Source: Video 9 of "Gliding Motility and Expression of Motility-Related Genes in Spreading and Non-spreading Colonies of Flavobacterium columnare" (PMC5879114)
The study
The authors compare three colony types (rhizoid, rough and soft) of one strain of the fish pathogen Flavobacterium columnare. They grow them at different nutrient levels, film cells and colony edges, and measure expression of genes linked to gliding motility and the type IX secretion system.

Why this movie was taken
It follows colony formation over a longer timescale than the paper's other, short movies. It shows strain B067, rhizoid (Rz) colony type, on normal-strength (1x) Shieh medium. A few microlitres of overnight culture were placed between the chamber bottom of a microslide and an agar layer, cultivated overnight at room temperature, then imaged at the edge of the colony. Single greyscale view, 60x water objective on a laser scanning confocal microscope (488 nm laser); no fluorescent label is mentioned. The recording covers 8 h, played 1,800 times faster than real time; 480 frames, so about 1 min per frame (calculated). Scale bar 20 µm. No clock is printed.

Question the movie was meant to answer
How are the cells at the colony edge arranged, and how do their arrangement and the area they occupy change, if at all, over several hours?

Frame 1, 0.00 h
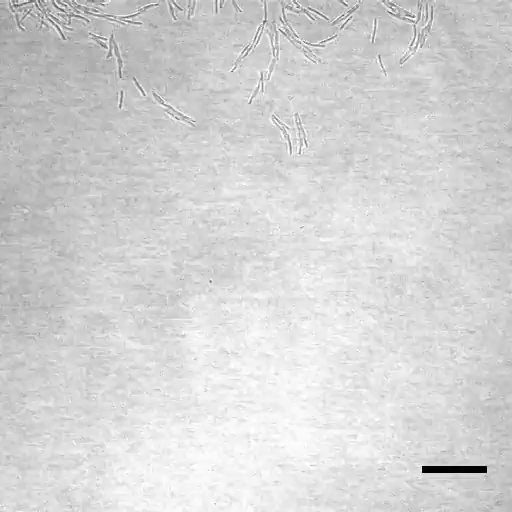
The system is the advancing edge of a rhizoid *Flavobacterium columnare* colony, made of slender rods squeezed between the chamber bottom and agar. These bacteria have no flagella. In related flavobacteria, a motor in the cell envelope, powered by the proton gradient, drives adhesins such as SprB along the cell surface, and the type IX secretion system delivers those adhesins to the surface; an adhesin gripping the substrate pushes the cell along its long axis. Growth adds cells behind the front, so a colony can expand by gliding, by division, or by both. The movie will test how these cells arrange themselves and how much ground they take over 8 h.

At the start, the edge is sparse and branched. Rods roughly 5–8 µm long, unlabelled and seen by their refraction, lie side by side and end to end in narrow, curving files one to a few cells wide that project from the denser colony. A few small groups and single cells lie detached ahead, up to about 45 µm into otherwise empty territory. Such alignment fits cells following one another or staying together after division, and the detached groups suggest gliding, but one still frame cannot show movement.

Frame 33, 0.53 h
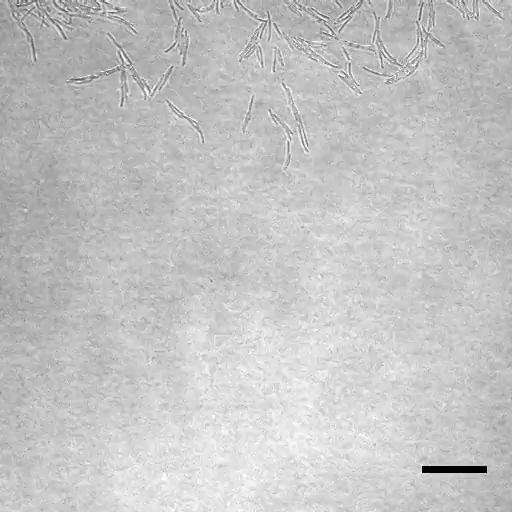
The edge cells are gliding and rearranging much faster than the front advances. The clearest sign is a short group of cells that appears beside the left-hand file within about five minutes, its far end about 17 µm out. By 0.45 h it has become a side arm joined to that file. Division could not carry cells that far so quickly, so gliding probably did, supporting the earlier suspicion. The tip of the central branch has also broken away as a separate, slender group, and one side-by-side cluster ahead has drawn out into a file over 20 µm long, probably by cells sliding past each other, perhaps with some elongation.

The foremost groups gained only about 5–6 µm, roughly one cell length. Net advance is therefore slow, perhaps because cells reverse or stay held to their neighbours. On the right, lone cells and files have merged into looping, one- to few-cell-wide strands. More cells now occupy the edge, but some entered from the colony, so growth cannot be separated out yet.

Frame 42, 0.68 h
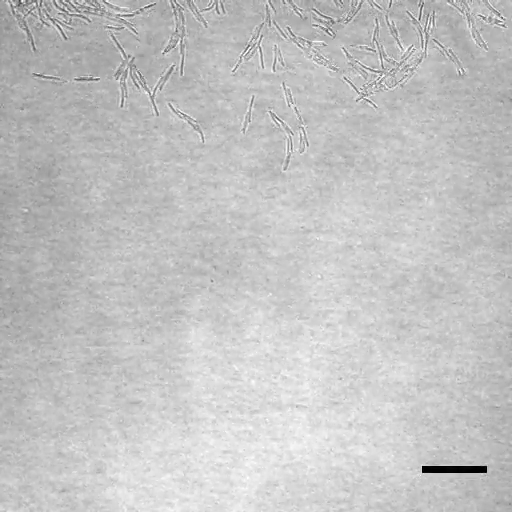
Gliding now redistributes cells within the edge, sideways and into bundles, while the farthest groups hold their ground. The left-hand side arm proves to be a temporary attachment. By 0.58 h its inner part is gone, probably drawn back into the parent file, and the outer group then glides away along its long axis, gaining about 11 µm by 0.68 h. A second short group comes out from the file at about 0.67 h on nearly the same line. It may be following a slime trail or a groove in the agar, or this may be chance. Division could not separate cells this fast, so the case for gliding strengthens.

On the right, the looping strand has thickened into a side-by-side raft several cells wide, its leading cells about 5 µm farther out. Cells arriving from neighbouring files probably built most of it. At the central front, paired cells have shifted past each other, yet the foremost tip has not advanced, so active cells need not enlarge the colony.

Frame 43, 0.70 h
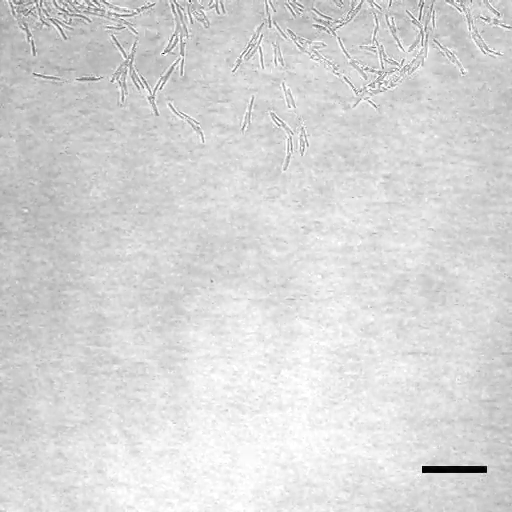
Within about one minute, cells behind the front glide along their long axes and join up existing files, while the foremost tip stays put. On the right, cells now bridge the gap between a file nearer the colony and the raft, and the neighbouring central file reaches the raft's outer end. The raft itself has drawn into a narrower bundle, probably as its cells slide into closer side-by-side contact. Farther right, a file's end has curved outward by about 5 µm, and in the left branched group a rod now projects several micrometres back toward the colony. Cells therefore move both outward and inward, which would help explain the slow net advance.

In the central branch, the cells linking two paired groups have partly slipped away or out of focus, leaving a gap, so these contacts look short-lived. Division is too slow for such changes. The ground ahead remains unoccupied; its brightening is probably illumination or focus, not growth.

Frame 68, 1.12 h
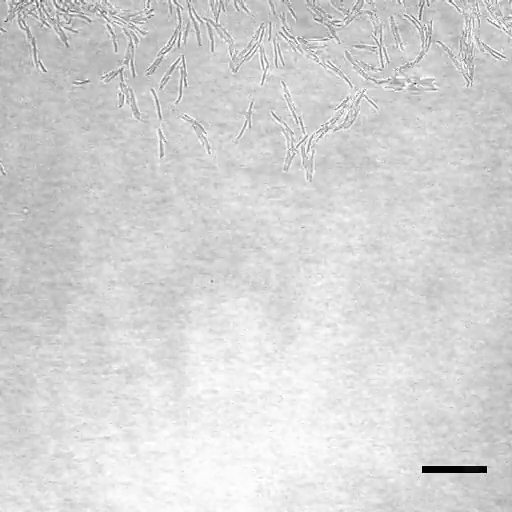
Groups of cells now glide outward together, and one of them bridges two parts of the front. The right-hand raft sends a bundle of aligned cells diagonally toward the central group, covering roughly 19 µm in about eight minutes. It seems to pull back slightly, then joins the central cells by 0.99 h. This fits cells gliding side by side, probably held by adhesive contacts, and is too fast for division. Other cells form a short sideways bundle behind it.

On the left, the end of the branched group extends about 16 µm outward, detaches, then slips back 3–4 µm after 0.99 h. This is the clearest sign so far that groups can reverse, as suspected earlier. The two groups lying ahead of the left file mostly disappear from their line between 1.05 and 1.12 h, though their destination is unclear.

The foremost central tip gains only 3–4 µm, so cells mainly fill and link the margin, and the ground beyond stays empty.

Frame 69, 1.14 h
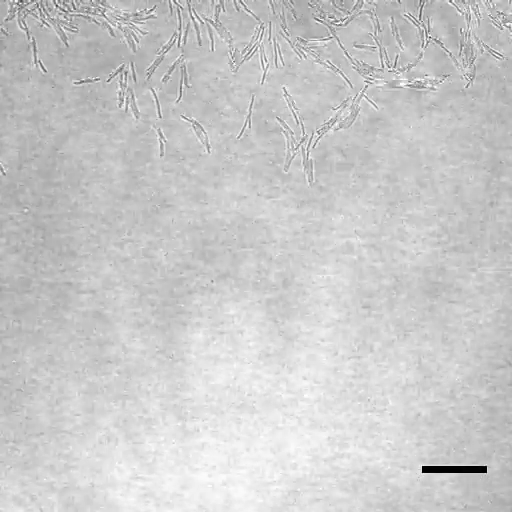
Gliding cells make and break contacts along the margin within about one minute, without taking new ground. On the right, the cells of the sideways bundle slide past one another and spread from roughly 18 to 26 µm along their shared axis. Their near end now meets the inner end of the diagonal bundle, so a nearly continuous strand runs along the front. Nearby, the curved file has met its neighbour and formed another junction.

On the left, the opposite happens. The file tying the branched group to the colony has parted, leaving the group isolated, and the two end-to-end cell groups ahead of it have separated by about 2 µm. The lone short rod beside them is now a line about 8 µm long, probably because an overlapped partner slid out; one minute is too short for growth.

These contacts must be weak enough for gliding to pull apart. The foremost tip gains only about 1 µm, and no cells are visible beyond it.

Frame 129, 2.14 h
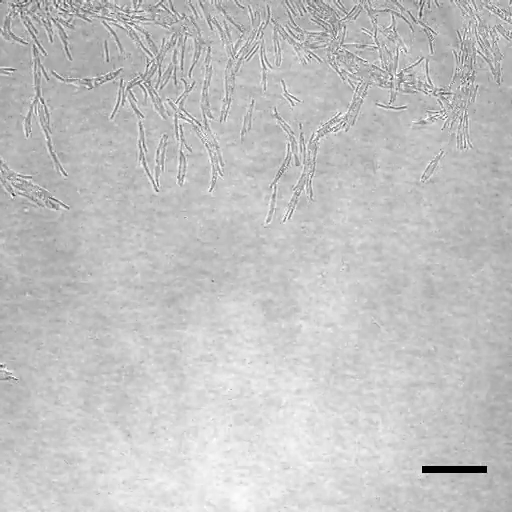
The margin now advances as a whole, because gliding cells stream out in bundles and their followers keep the new ground filled. The central branch gains about 11 µm and the group beside it about 16 µm, most of that by 1.64 h, after which it stalls. On the right, a column of aligned cells moves out nearly 20 µm. It sends a thin file ahead that covers roughly 12 µm between 1.64 and 1.80 h, then loses its linking cells and is left as an isolated spindle. On the left, another file reaches some 30 µm farther, and a raft enters from outside the field. A still more distant group appears by 2.14 h, probably also from the side.

The diagonal bundle lasts the whole hour, so not all contacts are as short-lived as I suggested.

Growth contributes too. A lone rod near the right-hand strand barely moves from 1.35 h yet lengthens steadily, as a single outline, from roughly 6 to 10 µm by 2.05 h. By 2.14 h a pale notch lies near its middle, where another cell's end also touches it, so the notch may be a forming division site or just that contact.

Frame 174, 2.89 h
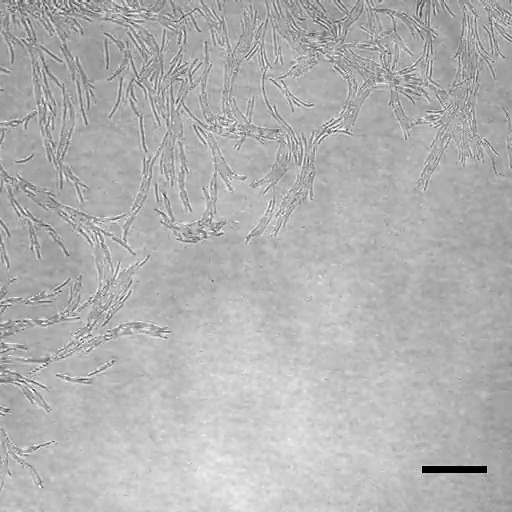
The colony now takes new ground mainly by collective gliding from a flank outside the field, while the original front slows. The distant group seen at 2.14 h proves to be the leading end of a large stream of cells, which advances about 47 µm, roughly 1 µm per minute, splitting into blunt rafts and then a long finger. The foremost central tips gain only about 6 µm. Growth adds cells, but not fast enough to drive this advance: the lone rod near the right-hand strand parts at its notch at 2.15 h into two end-to-end pieces of about 4–5 µm, most likely daughters, which then slide past each other. Nearly 50 minutes of growth thus yielded two cells and almost no new ground.

The streams also join into a network. The left raft sends a thin strand some 30 µm sideways, meeting a central file by about 2.51 h. Between 2.64 and 2.77 h a second bundle links it to the incoming stream, and more cells thicken that junction, enclosing empty ground. Nearby, two file ends meet and gather into a crosswise raft, although the thin link from the left strand has parted by 2.89 h.

On the right, followers have reached the isolated spindle. Contacts that recruit cells probably persist, while thin ones break.

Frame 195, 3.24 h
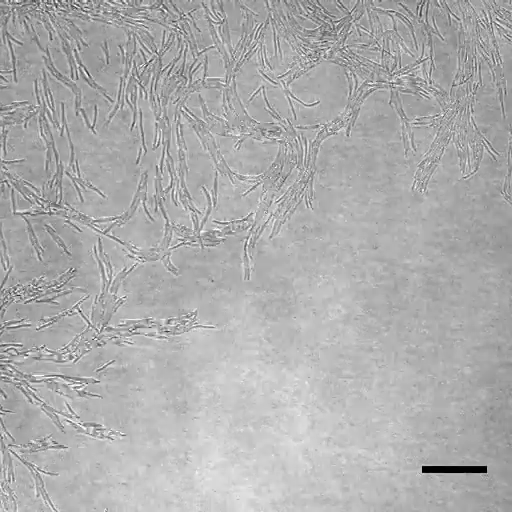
Cells in the gliding streams now tie the front together sideways while still pushing fingers outward. The incoming stream's raft meets the end of the left strand by 2.94 h. Their cells gather into a shared junction, which joins the crosswise raft by 3.12 h. That raft also extends about 9 µm to the central branch, so a nearly continuous strand borders enclosed empty ground.

Advance is local and uneven. A lower bundle gains about 15 µm by 3.01 h, roughly 2 µm per minute, then slows to a total of 24 µm. The long finger gains 14 µm and a thin central file 11 µm, while the right-hand column barely moves. One short rod stays put after its neighbours slide away, which argues against cells simply drifting with fluid.

The bundle between the left raft and incoming stream has thinned and nearly parted, so my suggestion that recruiting cells makes a contact persist needs weakening: cells can also drain away, probably into newer junctions.

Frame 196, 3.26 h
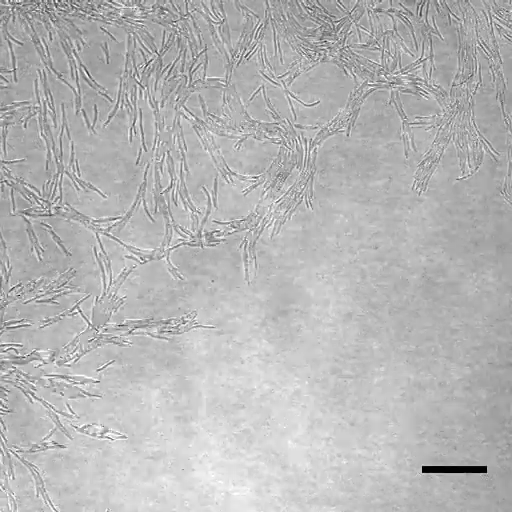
Gliding cells keep breaking and remaking links along the front within about one minute, taking almost no new ground. The clearest break is in the lower bundle. The file feeding it has separated from its leading group, which is now an isolated spindle about 17 µm long. The spindle's tip has moved only about 1 µm, while the file's end has slid about 3 µm past the old contact on a slightly different line. The followers therefore probably left the group, rather than the group pulling away. A rod from the group below now points across toward that file.

The incoming stream has also narrowed almost to a gap behind the long finger, whose tip stays put, so neither leading group needs continuous pushing from behind to hold its position. In the thin central file, a second line of cells about 10 µm long now lies beside the first, too fast for growth and probably cells gliding in from the branch. The crosswise raft remains joined to that branch.

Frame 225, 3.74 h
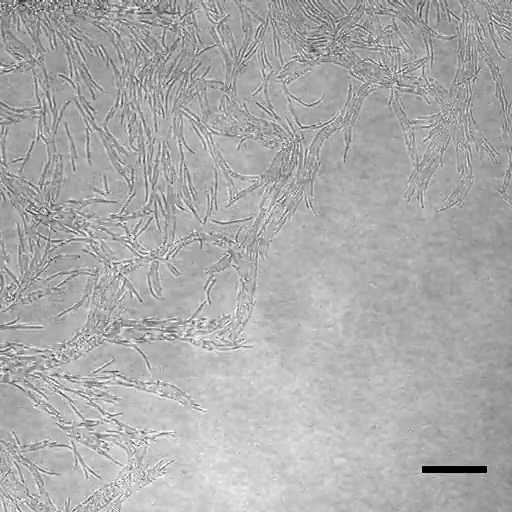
Gliding streams now close the front into loops, and fresh followers probably help leading groups advance. The long finger holds its tip until 3.57 h while its neck thins and, by about 3.51 h, parts. Cells from the incoming stream then refill the neck, and the tip gains roughly 9 µm in five minutes. Pushing, or more adhesive contacts pulling together, could explain this. The thin central file advances about 12 µm by 3.51 h, then stalls; the finger meets it by 3.74 h, enclosing empty ground. An earlier link, made by cells gliding back from the finger toward the crosswise raft, thins to scattered rods as the raft itself drains into an arc.

The lower groups gain most: one about 33 µm, while the isolated spindle regains followers and moves about 15 µm. A new stream from the flank covers some 15 µm within about four minutes, stalls, then joins the spindle's group. The lone rod below the stream still holds its place, yet since about 3 h it has lengthened from roughly 6 to 7.5 µm from one end, so it is growing without gliding. Cells also look denser behind, from growth, immigration or both.

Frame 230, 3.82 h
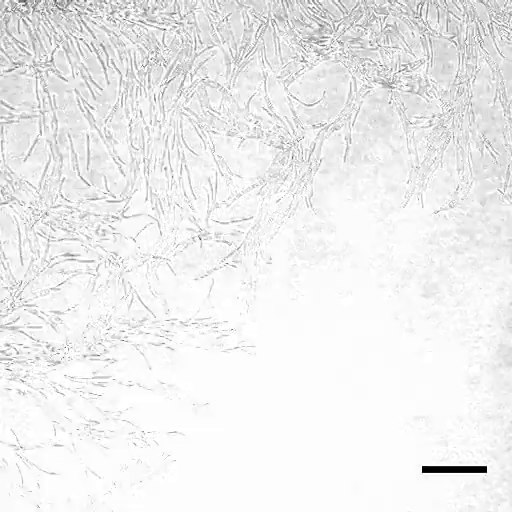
Gliding cells now consolidate the looped margin more than they extend it. At the corner where the thin central file meets the long finger, cells on the file's outer side slide about 5 µm along it within roughly a minute, reaching the finger's tip by 3.77 h and straightening that side of the loop. The finger's tip stays put, so meeting another stream probably redirects or holds cells rather than pushing them outward. On the flank, cells from outside the field move into the empty pocket above the incoming stream, which is too fast for growth.

Below, the leading group's neck thins to a narrow file by 3.77 h, yet its tip still gains about 3 µm. A neighbouring tip also creeps roughly 3 µm. The right-hand column holds still, so movement remains local.

At 3.82 h, the cells' apparent fading is overexposure, since outlines vanish in a single frame over empty ground too; it is not evidence of lysis or dispersal.

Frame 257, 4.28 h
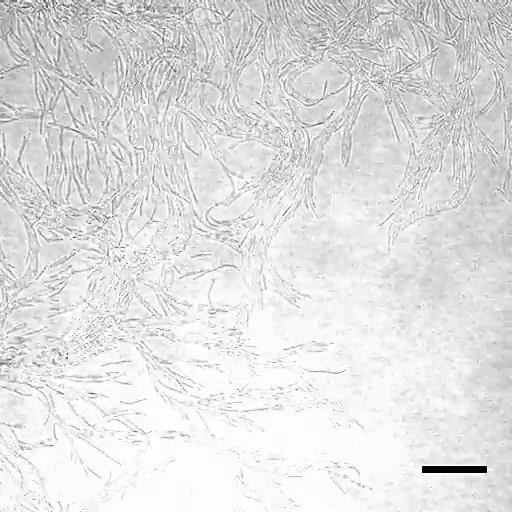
Gliding streams from the flank now drive the fastest expansion so far, while followers pack the ground behind. The lowest group lengthens into a tapering finger that ends roughly 60 µm farther out, and the leading group above it gains about 30 µm. The long finger gains about 27 µm and sends out a branch that ends roughly 40 µm beyond its old tip. Much of this comes in bursts of about 15–20 µm within four minutes between 3.91 and 4.04 h, then slows; growth could not do this. From about 3.9 h a new bundle leaves the dense junction and fans into the gap between streams, so followers fill space as well as feed leaders.

The older front restarts too. Beside the central finger, cells send out a side branch about 15 µm long. The right-hand column's leading cells bend toward the neighbouring files, moving roughly 19 µm and nearly enclosing empty ground. Loops therefore form by turning as well as by joining.

Some cells grow where they lie. In the round pocket near the central finger, a curved rod extends its free end, kinks there by about 4.2 h, and seems to be separating a straight daughter of about 6 µm by 4.28 h. A second lone curved rod, behind the long finger, also stays put. The cells' outlines have returned, confirming the earlier overexposure, though this exaggerates the apparent rise in density.

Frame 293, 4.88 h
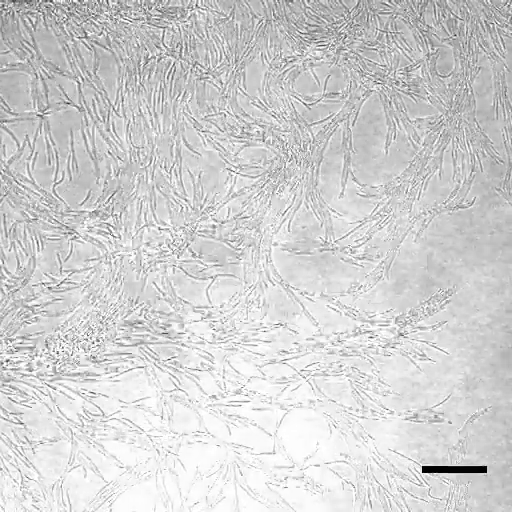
The flank streams keep expanding the colony, while cells of the older front increasingly glide sideways and close loops. The foremost flank raft advances roughly 30–35 µm by 4.68 h. It then slows and bends toward the older front, ending as a broad bundle. The stream below gains about 22 µm by 4.58 h, then only about 5 µm more. A thin file appears farther out by 4.88 h.

From about 4.57 h the right-hand column sends aligned cells toward the central finger, covering about 19 µm in ten minutes. They reach it by 4.88 h and enclose empty ground. This is far too fast for division. Another arm of the column nearly meets the finger's side branch, so a second pocket is closing.

The curved rod behind the long finger is touched by passing cells, yet stays put even when a file joins it, which weakens my idea that stationary cells merely lack company. It is alive: it lengthens from roughly 9 to 10–11 µm and bends more sharply near its middle. It may be anchored or poorly motile.

Cells also crowd behind the front, through immigration and probably growth, though less overexposure makes the increase look larger.

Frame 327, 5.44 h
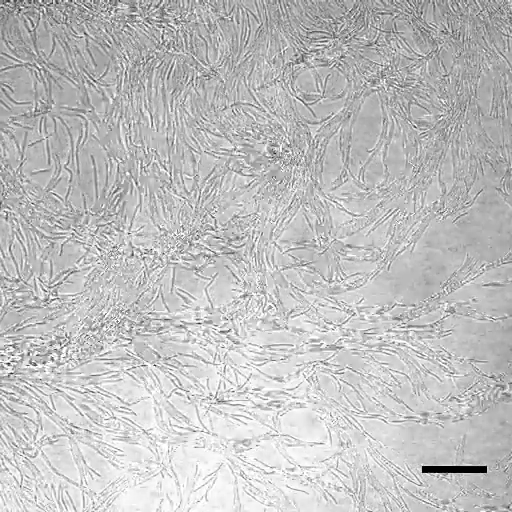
The flank streams resume gliding and carry the colony margin out of the field, while the older front packs and reorganises instead of advancing. The foremost raft covers about 20 µm by 5.06 h, roughly 2 µm per minute, and reaches the field's edge, where it persists as a narrower bundle with thin files. The stream below moves a similar distance and gets there by about 5.16 h. Growth is too slow for this, and further advance there can no longer be measured.

The right-hand column's outer edge barely shifts, so a wedge of ground between it and the streams stays empty. Behind, rods enter the pockets beside the central finger, and on the left they converge into a new junction from about 5.16 h. The crowded junctions look speckled rather than showing whole rods, perhaps because cells are stacking or tilting, though scanning moving cells could also break up their outlines.

The curved rod behind the long finger still holds its place, but it has lengthened to about 12 µm and folded into two nearly straight arms that meet at a sharp bend near its middle. It is probably close to dividing, with the bend at the division site, so it is held in place rather than inert. Cell density rises through gliding and probably division, though reduced overexposure exaggerates it.

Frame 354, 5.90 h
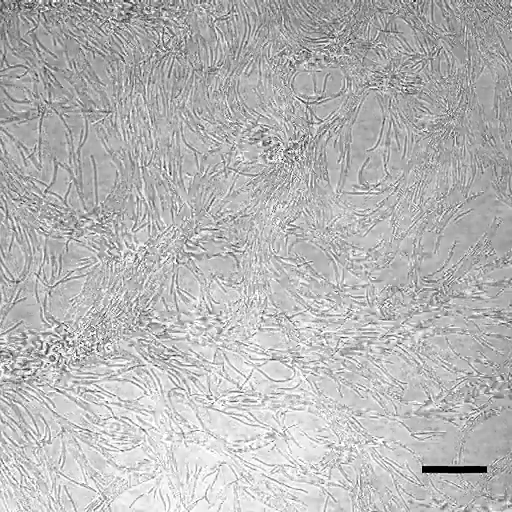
The older front now moves again, and gliding cells fill the wedge left empty at 5.44 h from both sides. Cells of the right-hand column fan out and reach the flank stream by about 5.68 h, while small bundles from that stream turn inward, rising roughly 10 µm or more into the gap by 5.90 h. Only a smaller pocket remains open. More aligned cells also occupy the spaces between the outgoing streams, so followers are probably widening the ground the leaders took. Division may add cells, but these shifts again look too fast for it alone.

Behind, a broad diagonal band of aligned rods makes a more continuous link to the dense left junction. Cells there and in the central junction grow darker and blurred, with rounded outlines. This persists at the same places, favouring stacking or tilting over a scanning artefact, although the cells' depth is not measured.

The bent rod behind the long finger ends its long stay. From about 5.57 h cells glide across it, its two arms come apart at the bend, and by about 5.7 h it can no longer be recognised, which fits division finished or forced by the crowd. Packing is not uniform: the round pocket near the central finger persists, bordered by curved cells.

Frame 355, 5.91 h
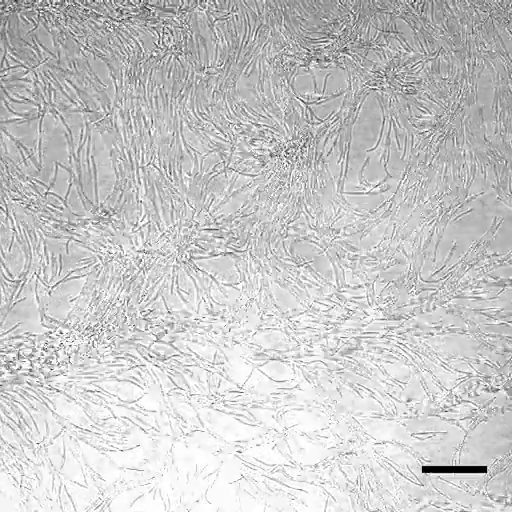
Gliding cells keep adjusting the packed margin within about a minute rather than taking new ground. At the wedge, cells of the right-hand column curve more clearly into the flank stream's diagonal bundle, strengthening that join. Farther out, rods form a clearer arc into a thin outgoing file.

In the band toward the left, rods now seem to radiate more plainly, and a smaller area shows dark, rounded outlines. The whole field brightens abruptly at the same moment, so this does not show that stacked cells flattened or slid apart. The dense left junction stays speckled.

In the round pocket near the central finger, the straight daughter cell and the curved rod beside it still hold their places, so some cells keep still in the midst of moving neighbours. Sparser cells in the lower margin mostly reflect renewed overexposure, not dispersal or lysis.

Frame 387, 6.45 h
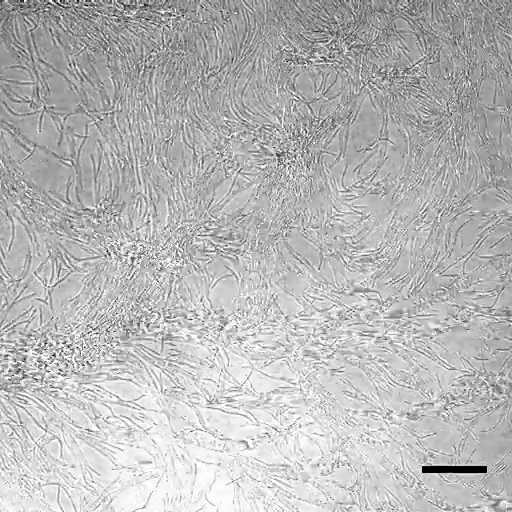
Gliding cells now mainly pack into the ground the colony already holds, and the crowded zones spread. The speckled texture of the dense left junction extends roughly 10–20 µm along the diagonal band, where formerly parallel rods lose their common direction by 6.45 h. Cells there probably stack or tilt as neighbours converge, with division adding some. Part of the apparent spread since 5.91 h is recovery from overexposure. The junction at the band's upper end goes from radiating rods back to dark, rounded outlines, but the falling exposure could contribute, so reversible stacking remains a suggestion.

In a sparse pocket above the band, a bent file becomes a small star of rods meeting at their ends by about 6.18 h, and it lasts through 6.45 h. Large junctions may begin this way if poles adhere, though rods could simply be crossing.

Curved files now occupy much of the right-hand wedge, and short rods crowd into the lower part of the pocket beside the central finger. Some pockets remain open, so filling is uneven. The fuller look of the lower margin partly reflects reduced overexposure.

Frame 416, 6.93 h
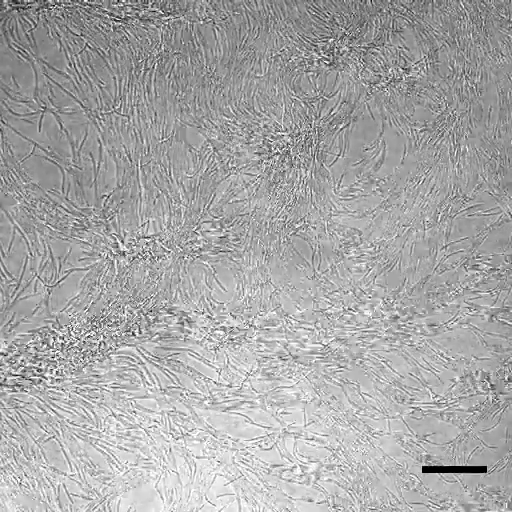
Gliding cells keep packing ground the colony already holds, and the crowded zones enlarge while some pockets stay sparse. In the dense left junction, the closely speckled zone extends roughly 15 µm farther along the diagonal band, intermittently at first and then clearly from about 6.76 h. Cells still stream in as aligned rods on its upper side, so convergence probably feeds the stacking or tilting, with division adding some. Cells in the upper right junctions also become more crowded by 6.93 h.

The star of rods above the band does not grow. It loses arms and rearranges by 6.61 h, then remains a simple Y through 6.93 h. This weakens my suggestion that such stars seed large junctions; steady inflow may matter more.

In the pocket beside the central finger, the thin arching file largely breaks up, leaving a small arc of rods, so enclosed ground can empty as well as fill. Below the band, rods draw into a more parallel, curved bundle. The fuller lower margin partly reflects less overexposure.

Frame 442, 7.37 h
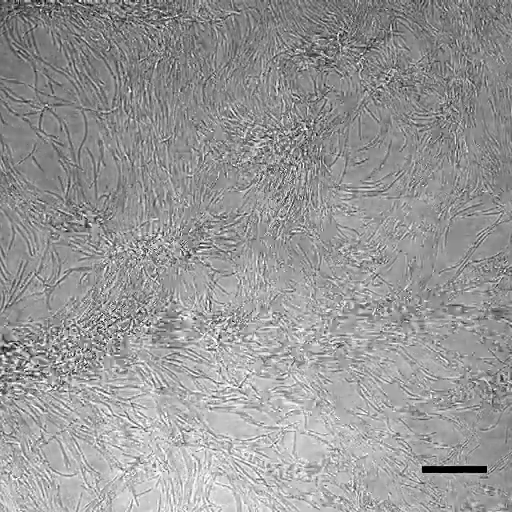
Cells keep crowding the existing junctions, but the packed patches are being redistributed as well as enlarged. Above the diagonal band, two small clusters merge into one speckled patch roughly 25 µm long, largely by 7.08 h, and rods fan out from its ends. Cells probably glide in along these aligned files and tilt or stack where they meet. The central junction also broadens, with clearer radiating rods from about 7.22 h. The dense left junction gains little length along the band, perhaps 10 µm, but its outer part grows more strongly speckled, so cells still arrive faster than they leave.

Farther right, one crowded junction loosens while rods converge at a nearby site, visible by 7.15 h. Cells also re-enter the pocket beside the central finger, where curved files about 20 µm long line its border by 7.30 h, reversing its earlier emptying. Below the band, the parallel curved bundle loosens. The Y of rods persists without growing, again favouring sustained inflow over simple pole contact as the builder of junctions.

